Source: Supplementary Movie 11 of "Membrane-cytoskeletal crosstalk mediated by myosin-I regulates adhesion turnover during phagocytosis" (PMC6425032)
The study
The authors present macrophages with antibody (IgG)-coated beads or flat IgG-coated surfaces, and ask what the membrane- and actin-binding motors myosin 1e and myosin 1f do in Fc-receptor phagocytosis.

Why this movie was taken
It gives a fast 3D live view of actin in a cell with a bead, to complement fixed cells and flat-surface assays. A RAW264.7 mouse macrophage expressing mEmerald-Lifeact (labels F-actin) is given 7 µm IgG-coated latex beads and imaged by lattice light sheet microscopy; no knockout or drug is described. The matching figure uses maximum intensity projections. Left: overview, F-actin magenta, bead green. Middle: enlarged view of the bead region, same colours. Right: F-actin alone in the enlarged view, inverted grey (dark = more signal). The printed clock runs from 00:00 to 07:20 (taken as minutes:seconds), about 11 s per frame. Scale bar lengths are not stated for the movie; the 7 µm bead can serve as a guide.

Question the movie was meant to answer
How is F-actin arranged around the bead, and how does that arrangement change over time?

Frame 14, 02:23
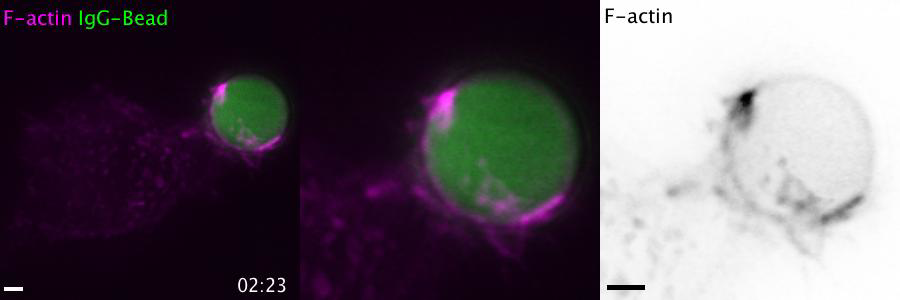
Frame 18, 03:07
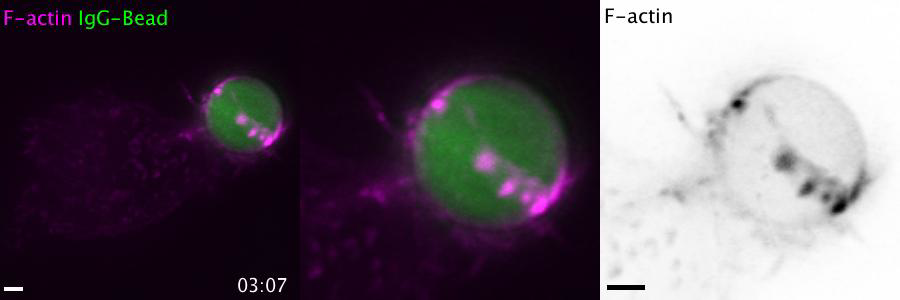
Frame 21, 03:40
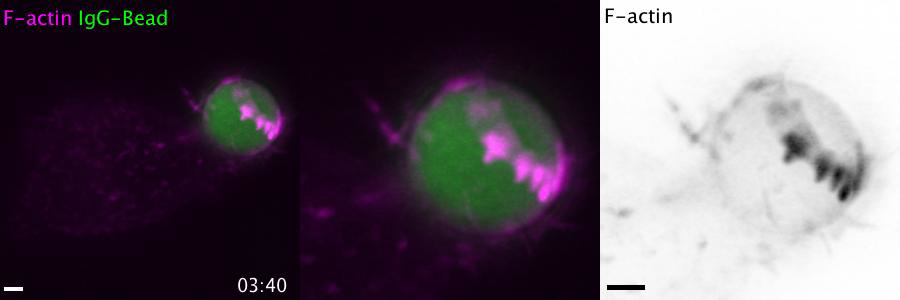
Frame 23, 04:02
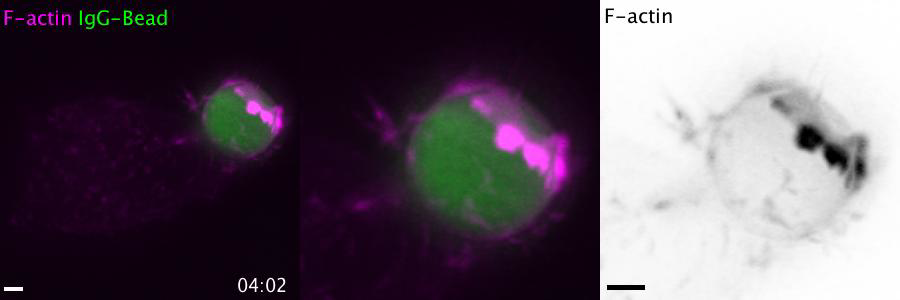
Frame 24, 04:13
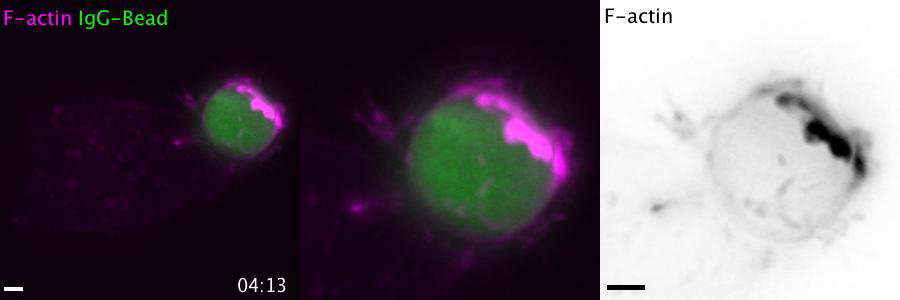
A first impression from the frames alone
Cell-body F-actin puncta fade while the cup is actin-rich and partly return after the rim dismantles. Seen: the cell body carries many Lifeact puncta and short bundles up to about 01:28. These become faint from about 02:56 to 05:08, when foci and arc are densest. Puncta and rods are visible again from about 06:36 to 07:09, after rim actin is lost. Inference: cup and cortex may draw on a shared limited pool of actin monomer, Arp2/3 or active Rho-GTPase regulators, so a strong cup starves the rest of the cortex. Competition between actin networks is established in other cells. The partial return argues against bleaching alone. The notes treated the cell body only as a check on bleaching at the rim, never as a possible partner in exchange. Confidence is low to moderate because display scaling and depth of the projection are unknown.

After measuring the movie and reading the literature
Actin spots thin near bead, partly return
In one macrophage swallowing a bead, actin spots in the part of the cell within about 11 µm of the bead became scarcer than image fading and video compression predict and partly came back afterwards, but the farthest part of the cell showed little beyond fading, and the cause was not tested.

The tests this claim most needs, bleach-corrected 3D sums, cell thickness, a total-actin label, more cells and blocking the cup, cannot be run on this compressed projection. The one other movie that could be tested, Movie 1, came out negative, though weakly. Everything below is one cell and one engulfment.

The first reader saw spots in the cell body fade while the cup grew rich in actin, and partly return after the rim came apart. The fade is plain in brightened frames. Much of it is ordinary. In the middle of the body the mean signal declines steadily and never recovers, spots decline no more than fading predicts, and compression becomes coarser late in the movie.

It is not all ordinary. I dimmed the first six frames by the measured fade, compressed them until their blockiness matched, and counted spots at fixed distances from the bead. While the cup was densest, three of three shells between about 3.5 and 11.5 µm held only a quarter to a half of the spots predicted. The shell at 11.5-15 µm was near prediction. Later, all three recovered part of the shortfall and the farthest did not. So the observation survives, narrower than stated: a regional, patchy loss with partial return.

An earlier draft of mine called the effect a narrow strip with an almost total loss and a delayed return. Further checks did not bear this out. The enlarged panel shows a milder loss and an earlier partial rise, the raw shells are not steeply graded, and individual tiles gain as well as lose spots.

What causes it is open. The near-bead haze thins and recovers along with the spots, and the later structures are largely streaks and protrusions, so reshaping of the cell is my first choice. But spots also fall relative to the haze, so thinning is not the whole account. Local suppression or recruitment of cortex is possible. A cell-wide shared pool is not excluded: the tail region shows a cup-linked term and a relative rise in spots as the cup falls. The neighbouring region shows no such term, and mean far signal keeps falling.

The paper does not discuss the cell body here; its figures are cropped to the cup. It does say that actin waves on flat IgG are cleared of cortical actin, the nearest known statement. Competition between actin networks is known elsewhere. I found no report of it for cup against cell body, mostly from abstracts.

Verdict: partly confirmed in one cell, cause untested, shared pool not established.

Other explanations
1. Cell-wide shared pool of actin, Arp2/3 or GTPase regulators: about 15 %. For: opposite trends up to frame 30; in the tail box (x 40-85) a quadratic-time model with a cup term fits better (AIC -262 vs -249, coefficient -0.42, interval -0.68 to -0.17), and contrast-normalised puncta there rise from 2.0 to 5.1 % as the cup falls. Against: early cup and time are inseparable (rho 0.998); the 85-120 box gives no cup term (0.02, interval -0.20 to 0.23); far mean keeps falling as the cup falls; Movie 1 negative.
2. Local suppression or recruitment of cortex near the cup: about 25 %. For: distance dependence after codec correction; contrast-normalised loss. Against: among raw shells the gradient is not steep or monotonic (observed/fade 0.19, 0.40, 0.34, 0.58), and the innermost shell loses less.
3. Fade plus compression only: about 10 %. For: enough for the central box and nearly for 11.5-15 µm. Against: the matched simulation leaves a two- to four-fold shortfall at 3.5-11.5 µm. The stand-in is JPEG on already compressed frames, not the real codec.
4. Lifeact probe drawn to the cup: a possible contributor; not separable without total actin.
5. Protrusions entering the projection explain part of the return.

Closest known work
Nearest opened: PMC6425032 (source, passages read). Same movie; reports that waves on flat IgG are cleared of cortical actin. Left as new: a time course of spot loss and partial return around a bead, in one cell.
PMC13142426 (2026 preprint, long section read): same cell line, probe and microscope type; cup podosomes, teeth, ring and closing cap; no cell-body depletion in what I read.
PMC8585483 (passages read): lattice light sheet of actin teeth with soft particles; no cell-body exchange in those passages.
PMC6586355 (passages read): reconstituted Arp2/3 and formin networks compete for shared components and it cites competition in cells; same idea, not phagocytosis.
PMC4634337 (abstract opening only, not opened): Rac/Cdc42 shut-off at cups.
Nine searches (8, 9, 10, 16, 17, 28, 29, 31, 32), mostly abstracts, showed no report of cell-body spots falling and returning with a cup.

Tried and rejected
My first version said the far body is pure fade and the loss is a narrow strip by the bead. Shells and tiles withdrew that: in raw shells, loss beyond fade reaches 15 µm (0.58 of predicted); only after adding compression is the 11.5-15 µm shell near prediction. The claimed steep gradient, and the roughly one-minute lag of the return, are also withdrawn: the lag appears in one box of the overview but not cleanly in the enlarged panel. Whole-body counts mix regions. Time-plus-cup models depend on region and time curve. Cup plus body sums were not used as a mass balance (projection, saturation). Not runnable: raw 3D sums, true bleach correction, thickness, total actin, cup blockade.

